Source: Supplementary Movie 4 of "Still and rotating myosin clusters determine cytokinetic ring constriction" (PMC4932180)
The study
The authors stand dividing mammalian and fission yeast cells upright in microfabricated cavities, so that the whole cytokinetic ring lies in one focal plane, and study how actin and myosin are organised in the ring and how they behave over time.

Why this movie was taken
It looks at the ring of fission yeast (Schizosaccharomyces pombe) at a time resolution of seconds. No drug treatment is stated. Two panels show different cells, so they cannot be compared point by point: left, actin (CHD-GFP); right, myosin (Rlc1-mCherry according to the caption). Both are shown in greyscale, brighter meaning more label. Fission yeast rings were filmed on a spinning disk microscope with a 100x objective; the images for this movie were enlarged and smoothed. 27 °C. Each panel has its own clock (mm:ss): left 00:00 to 01:57 (about 3 s per frame), right 00:00 to 02:36 (about 4 s per frame), 40 frames. Scale bars 1 µm.

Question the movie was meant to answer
How are actin and myosin distributed around the ring, and does this distribution change over a few minutes, and if so how?

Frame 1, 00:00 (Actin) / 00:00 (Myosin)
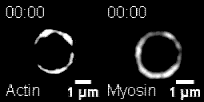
The contractile ring of a dividing fission yeast is a membrane-anchored band of actin filaments, crosslinkers and type II myosins (Myo2 and Myp2). Formins such as Cdc12 nucleate the filaments and myosin heads pull on them, producing tension while the septum, the new cell wall, grows inward behind the ring. CHD-GFP binds filamentous actin, whereas Rlc1, the regulatory light chain, reports myosin II. Because the cells stand upright, the whole circumference can be followed at once. The experiment asks whether material is evenly spread, and whether any enriched regions stay put, exchange in place or travel around the ring, which would imply different arrangements of filaments and motors.

Both rings are already assembled, and at roughly 2.5 µm across they are narrower than a typical cell of about 3.5–4 µm, so constriction has probably begun. Actin is strongly uneven: two thick accumulations lie on one half, a longer arc on the other, with gaps between them. These gaps may still hold filaments too sparse to show at this contrast. In the other cell, myosin forms a continuous ring, but with richer arcs and one depleted stretch. A single frame cannot tell whether these patterns are stable or moving.

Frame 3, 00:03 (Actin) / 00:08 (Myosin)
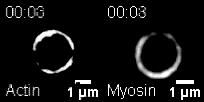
Both rings redistribute material within seconds while their diameters hold. At the known rate, roughly 0.3 µm of circumference per minute, constriction would be too small to see here.

By about 6 s on the actin clock, the thickest actin accumulation has spread along the ring, advancing its free end by about 0.4 µm. The neighbouring accumulation has thinned, and its end has edged the opposite way. On the other half, actin has thinned at mid-arc and thickened to either side. These opposing shifts do not look like one rigid rotation; motors sliding filaments, or rapid assembly and disassembly, could produce them.

In the other cell, myosin falls between 0 and 8 s along one previously moderate to rich stretch, leaving a gap, while the depleted stretch nearby fills in; the opposite half stays rich. Myosin may be travelling along the ring, or lost and recruited locally. Slight focus or tilt changes could exaggerate this, so two steps cannot establish a direction.

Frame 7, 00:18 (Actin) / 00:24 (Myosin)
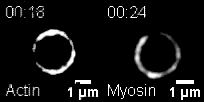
Parts of the ring now appear to travel along the circumference, and in the actin ring not all in one direction. The front of the richest accumulation pulls away as a separate patch by 12 s and creeps on the same way until 15 s. Across the ring, an actin arc shifts in the opposite rotational sense, both ends moving roughly 0.4 µm before it joins its neighbour by 18 s. The patch's site is then almost empty while the next arc reaches toward it, so the patch either merged or disassembled.

In the other cell, myosin concentrates from a broad arc into denser clusters, and its brightest peak shifts about 0.7 µm over 16 s, close to 45 nm/s. The depleted stretch stays open, arguing against fast uniform mixing.

Such speeds fit motors moving along filaments of mixed polarity, probably pulling material into clusters. Local turnover could mimic travel, and a patch followed over two or three frames is weak evidence. The actin ring's diameter holds; the myosin ring may be narrowing, but by only a few hundredths of a micron so far.

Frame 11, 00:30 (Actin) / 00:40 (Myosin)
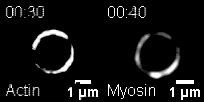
Material is piling up at some sites rather than circulating as a fixed pattern. In the actin ring, the thick arc lengthens at one end only. Its front advances about 0.5 µm in 12 s, near 40 nm/s, partly by absorbing a small patch ahead. That patch lies behind the place the earlier travelling patch had reached, so the earlier one's fate stays unclear. The arc's other end stays put while the thin link beyond drops out. Sliding of the whole ring cannot do this; motor pulling plus local assembly could. The opposite arc thins in its middle and thickens to one side.

The gap ahead of the front bridges for about 3 s, then reopens, so sparse filaments probably persist there below the display threshold.

In the other cell, the myosin peak that seemed to travel stops and slips back by about 0.2 µm, so steady motion in one direction is not supported. Its neighbouring arc brightens beside it as the far arc dims, which overall bleaching cannot explain. The original gap nearly closes while another, opened by 28 s, persists. Transport and local exchange both fit.

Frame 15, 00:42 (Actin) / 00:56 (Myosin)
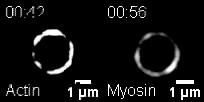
The ring is both condensing existing arcs and gaining or losing material locally, faster than steady transport seems able to supply. In the actin ring, the thick arc draws in at both ends, by about 0.3 µm, and bunches in its middle. Its earlier advance has stopped, as expected if myosin pulls antiparallel filaments together. The facing arc instead extends toward it, by about 0.3 µm, narrowing the gap.

In the opposite gap, actin appears within 3 s, bridges briefly at 36 s, then splits into two pieces by 42 s. Its densest part jumps about 0.6 µm in 3 s (about 200 nm/s) and then stays, so local assembly and loss, or sparse filaments bundling above the display threshold, fit better than travel.

In the other cell, the myosin maximum switches to the adjacent cluster within 4 s and stays there through 56 s, again unlike gliding. The persistent gap fills by 48 s, but most of the ring brightens then, so focus may contribute. The myosin ring is now about 0.1 µm narrower than at the start, its inner and outer edges both moving inward, so it is probably constricting; the actin ring has hardly changed.

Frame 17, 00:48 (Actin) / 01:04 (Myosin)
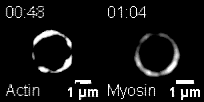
The ring keeps its actin in arcs that gain and lose filaments within seconds while drawing material into denser bunches. In the actin ring, the patch at the opposite gap nearly disappears by 45 s, supporting local loss or unbundling over travel. By 48 s the lower arc has pushed its end about 0.6 µm toward that site over 6 s, roughly 100 nm/s. It has thickened at both ends and thinned between, as if motors were pulling filaments into two clusters, perhaps with new assembly at the advancing end. The gap between the thick arc and its facing neighbour closes to a thin link, as that neighbour's end keeps moving toward the thick arc. The neighbour also breaks mid-length by 45 s and the break widens by 48 s, although a clipped outer edge may exaggerate the later gap.

In the other cell, the myosin maximum still holds its place. The adjoining arc brightens by 64 s, favouring recruitment or short-range inflow over circulation. A gap opening at 60 s closes in 4 s, so it could be flicker.

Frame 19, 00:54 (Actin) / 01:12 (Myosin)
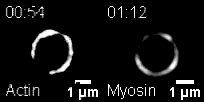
The ring keeps switching between dense bundles and near-empty stretches within seconds, but one boundary now shows sustained travel. In the actin ring, the cluster that had gathered at the lower arc's leading end shrinks to a faint remnant by 51 s and is gone by 54 s, so that advance did not last. The thick arc instead fills the opposite gap, its end jumping about 0.8 µm between 51 and 54 s. At roughly 250 nm/s, and with a faint patch already there, this is more likely local assembly or bundling of sparse filaments than travel of the whole arc. The facing arcs rejoin by 51 s. The upper one's end has moved one way by about 0.8 µm since 36 s, near 45 nm/s, while the thick arc's end beside it retreats, so this narrow gap itself has travelled, as motor-driven sliding would do.

In the other cell, myosin drains progressively from one stretch over 8 s, while a broad, weak arc beyond the older gap condenses into a bright cluster, thinning beside it. Short-range pulling plus recruitment would explain this. The rich lower half largely persists, so uniform dimming does not fit, though tilt might contribute. The myosin ring has narrowed to about 2.2 µm, whereas the actin ring has barely changed.

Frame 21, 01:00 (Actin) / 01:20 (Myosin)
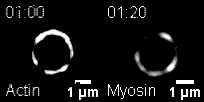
Patches of the ring now seem to move in opposite directions at once, the clearest sign yet of short-range travel. In the actin ring, the tip of the thick arc pinches off by 57 s, and its dense body moves about 0.5 µm in 6 s, near 80 nm/s, while a gap opens behind it. Across the opposite gap, the lower arc breaks from its neighbour by 57 s, then both its ends shift toward the patch by about 0.1-0.2 µm over 3 s. The gap between them shrinks from about 1.3 to 0.5 µm. Motors pulling on filaments of opposite polarity could drive this, though end assembly and disassembly could mimic it. The former thin link in the upper arc fills within 3 s, so local gain or bundling continues too.

In the other cell, myosin drains from between two clusters as they compact, their peaks moving less than about 0.2 µm. Here condensation and loss fit better than travel.

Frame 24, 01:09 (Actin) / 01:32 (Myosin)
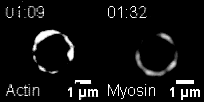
In the actin ring, the lower arc keeps travelling in the direction it had taken, and the patch it was approaching turns to move the same way. The lower arc's leading end advances about 0.5 µm in 9 s, near 55 nm/s, while its trailing end retreats about 0.7-0.8 µm between 63 and 69 s. Both ends have moved in this one sense since 57 s, which is the best evidence so far for an arc sliding along the ring. The arc also shortens and splits, so filaments are probably lost at the rear as well as carried forward. The patch that had left the thick arc reverses and rejoins it by 69 s, drifting about 0.7 µm, near 80 nm/s. A faint remnant at its former site keeps local turnover possible.

Elsewhere, the upper arc breaks by 63 s, and its detached end compacts into a thick cluster, as motor pulling could produce. Actin bridges the break again by 69 s.

In the other cell, the bright myosin cluster spreads by 84 s, then partly re-forms within about 0.2 µm of its old place. Overall dimming could be bleaching or defocus, but the wide depleted stretch persists.

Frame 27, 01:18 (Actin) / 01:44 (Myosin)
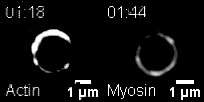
The ring now gathers actin into nearly one half while leaving a long stretch apparently bare, so clusters are short-lived here. In the actin ring, the thick arc fills toward both sides by 75 s. Its bulk thickens where it had been thinnest, and its other side absorbs the lower patches, which keep moving toward it at up to about 100 nm/s until 72 s. It then bunches into two by 78 s with a thin link between, as motor pulling could produce. The cluster formed at the facing arc's end holds within about 0.2 µm until 75 s, then vanishes. A smaller patch appears about 0.75 µm further round within 3 s, roughly 250 nm/s. After such a standstill, loss plus local assembly or rebundling fits better than travel. The lowest segment disappears at 72 s and returns at 75 s, probably crossing the display threshold.

In the other cell, myosin evens out: one cluster drifts about 0.3-0.4 µm by 100 s, then stops, while the gap ahead fills. The wide depleted stretch also narrows, so spreading plus recruitment is likely. The myosin ring, now about 2.1 µm across, keeps narrowing; the actin ring does not clearly do so.

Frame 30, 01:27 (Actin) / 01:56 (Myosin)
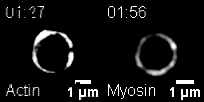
The ring repopulates its bare stretch by extending actin from one side and thickening it in place. The small actin patch lengthens about 0.6 µm toward the thick arc by 81 s, near 200 nm/s, while its rear end stays put, so it is not gliding. Cdc12 elongates single filaments at only about 10-20 subunits per second in vitro, some 25-55 nm/s, and more slowly when Myo2 pulls (PMC5614989), so nucleation at several sites, or bundling of filaments already there, probably contributes. The thick arc's tip advances more slowly, about 0.3 µm in 9 s. The two meet through a thin link at 84 s, then separate by 87 s, leaving a gap of roughly 0.2 µm. Meanwhile the thick arc's bulk gathers on one side and thins toward that tip, while the lower segments join into a continuous arc, so clustering and filling coexist.

In the other cell, myosin nearly closes the wide depleted stretch, mostly in the last 4 s, but the whole ring brightens by about a third in that step, so focus may contribute. One cluster spreads by 112 s and a peak re-forms about 0.4 µm further round, while the lower maximum holds its place, favouring local exchange over whole-ring circulation. The myosin ring continues to narrow slowly; the actin ring holds.

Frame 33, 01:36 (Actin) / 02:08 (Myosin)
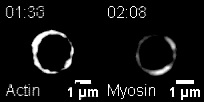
The ring is now shuffling actin between neighbouring stretches over seconds. The bare stretch left last time is bridged by 90 s and continuous by 93 s, but it thins to a link further back by 96 s, so refilling does not stabilise it.

Around the ring, the thin lower arc loses about 0.8 µm of its tip by 90 s, then regains it between 93 and 96 s. That is over 250 nm/s across a site where a faint remnant persisted, so rebundling or assembly on surviving filaments fits better than gliding. The thick arc's bulk spreads, then regathers about 0.5-0.6 µm back along the ring in 9 s (about 60 nm/s). Motors could produce that shift, or loss on one side with gain on the other.

In the other cell, myosin drops along one half by 120 s and stays weak, while two clusters opposite fuse by 124 s. The fused cluster's richest point then shifts about 0.3 µm toward the upper cluster, which holds its place. Short-range inflow or recruitment fits; tilt could deepen the contrast. A small gap at 120 s closes within 4 s, so it may be flicker.

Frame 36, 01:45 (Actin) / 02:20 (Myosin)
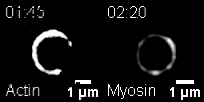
The ring loses actin in place along about a quarter of its circumference while the rest consolidates. Beside the lower arc, the actin cluster halves by 99 s without moving and is gone by 102 s, so disassembly or unbundling fits better than travel. Cofilin severing or filament breakage under motor tension could do this. The next segment drops its thin link to the thick arc by 99 s, then shortens by about 0.4-0.5 µm from its far end in 6 s. What remains, a compact patch, rejoins the arc's tip by 105 s. Its near end barely moves, so loss at the rear fits better than gliding.

The lower arc's end thickens while creeping perhaps 0.2 µm. The thick arc's richest part changes place, about 1.1 µm nearer the compact patch by 105 s, gaining there before it fades at the old site. Focus tilt could deepen the contrast.

In the other cell, the lower myosin arc's richest point moves another 0.5 µm toward the upper cluster by 132 s and fills the space between, as short-range transport would do. The lower arc then condenses into two peaks about 0.8 µm apart by 140 s, while the upper cluster stays near its place, so clustering and exchange go on together. The top gap closes.

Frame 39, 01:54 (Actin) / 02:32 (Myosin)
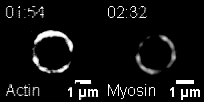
The ring shifts actin coverage around its circumference, rebuilding the stretch it had just lost while emptying the opposite side. In the actin ring, the compact patch separates from the thick arc and lengthens away from it by about 0.5 µm by 108 s, then relinks and thickens in place. The lower arc's end barely moves until 111 s, then advances about 0.6 µm in 3 s (near 200 nm/s), cutting the gap from roughly 1.2 to 0.6 µm. So abrupt an extension again suggests assembly or bundling of sparse filaments. Across the ring, the arc thins progressively from 108 s and breaks by 114 s, leaving faint remnants, while the lower arc fragments into clusters. Filament loss and motor pulling could both contribute; tilt could exaggerate the opposite changes.

In the other cell, the long-lived upper myosin cluster finally spreads and dims, leaving two weaker peaks. The top gap reopens by 144 s and persists. The weak side fills evenly by 148 s, then condenses into one cluster beside depleted stretches by 152 s, so enriched sites are not permanent. The myosin ring has narrowed to about 2.0 µm, so it keeps constricting while patchy; the actin ring changes little.

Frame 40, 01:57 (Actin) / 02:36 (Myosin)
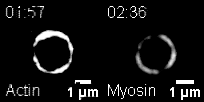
The ring closes one actin gap while clearing another, so its coverage is still shifting when the movie ends. In the actin ring, the gap of about 0.6 µm between the thick arc and the lower arc is bridged within 3 s by a thin link, and the fragmented lower arc rejoins. Joining at several places at once fits assembly or bundling of sparse filaments better than gliding. Across the ring, the faint remnants have almost gone, though the thick arc's tip edges about 0.2 µm into that gap.

In the other cell, myosin clusters spread into smoother arcs. The weak stretch partly refills, while the top and lower gaps persist.

Over 2-3 minutes both proteins stayed uneven and rearranged within seconds. The myosin ring narrowed steadily from about 2.4 to 2.0 µm, the actin ring only by about 0.1 µm. Followed around the circumference through time, some actin boundaries and arcs ran in opposite directions at roughly 40-70 nm/s for 15 s or more: one gap ran one way from 36 to 54 s, and the lower arc ran the other way from 57 to 72 s. Myosin enrichments mostly held their places or shifted in short steps. Travel in both directions is therefore likely in the actin ring, mixed with local gain and loss; no cluster made a full circuit.

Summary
The fission yeast ring is a membrane-anchored band of actin filaments pulled by myosin II while the septum grows behind it. Throughout, both proteins stay uneven and rearrange within seconds. On the actin clock, arcs condense at 42 s, a gap travels one way from 36 to 54 s, patches approach each other at 57–60 s, and the lower arc slides the other way from 57 to 72 s. By 78 s much of one half looks bare, yet actin spans it by 93 s, and gaps open and refill again through 117 s. Myosin, in another cell, gathers from a nearly continuous ring at 0 s into separate clusters by 80 s. One lasts for over a minute before spreading by 152 s.

The myosin ring narrows steadily from about 2.4 to 2.0 µm, roughly 0.4 µm of circumference per minute, somewhat faster than the 0.3 or so in another ring of this study filmed through full constriction. The actin ring narrows by only about 0.1 µm. Motor pulling, recruitment and turnover probably act together.

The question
Largely answered for whether the pattern changes, less so for how. Distribution is clearly uneven: actin lies in arcs with gaps (0, 42, 60 s), and myosin in clusters and depleted stretches (56, 80, 128, 156 s). It changes within seconds. Some actin travels in each rotational sense at roughly 40–70 nm/s, best seen as a gap moving about 0.8 µm from 36 to 54 s and an arc sliding the opposite way, its front by about 1 µm, from 57 to 72 s. This fits material moving both ways on filaments of mixed polarity. Other regions stay, spread, vanish or reappear in place. Myosin in its own cell mostly holds its places, with slow drifts and short steps such as a 0.7–0.8 µm shift from 120 to 132 s. No cluster could be followed around the whole ring, and the two labels were not filmed together in one cell.

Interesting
The myosin ring constricts while its myosin is patchy, so even coverage may be unnecessary. Fairly sure: myosin dims to about half, but the inner edge moves inward as well as the outer, which dimming alone would not do. In rings isolated from the cytoplasm, where turnover is absent, myosin aggregates without limit and rings fracture (PMC9618044), so turnover may be what lets clusters here dissolve. Test by slowing myosin turnover while measuring diameter with a membrane or septum marker.

Both rings stay round despite apparent gaps. Sparse filaments below display threshold, membrane anchoring or the septum may hold the shape and carry load. Super-resolution imaging found actin evenly spread along the ring (PMC5779233), which favours sparse filaments in the gaps. Roundness is clear; the cause is a guess. Test with unsaturated imaging, and by laser-cutting bright arcs and gaps to compare recoil.

Actin ends sometimes jump at 200–300 nm/s, as at 96 and 114 s, faster than the slower drifts here and than Cdc12 elongation in vitro (about 25–55 nm/s, PMC5614989). This may reflect rebundling or several nucleation sites rather than gliding. Moderately sure, since tilt and thresholding could contribute. In a latrunculin-treated ring of the same study, myosin clusters stay nearly still for 11 minutes while actin still fluctuates, so the myosin shifts here may need actin turnover. Test with faster two-colour imaging of actin and Cdc12 in one cell, photobleaching, and reduced Myo2 activity.

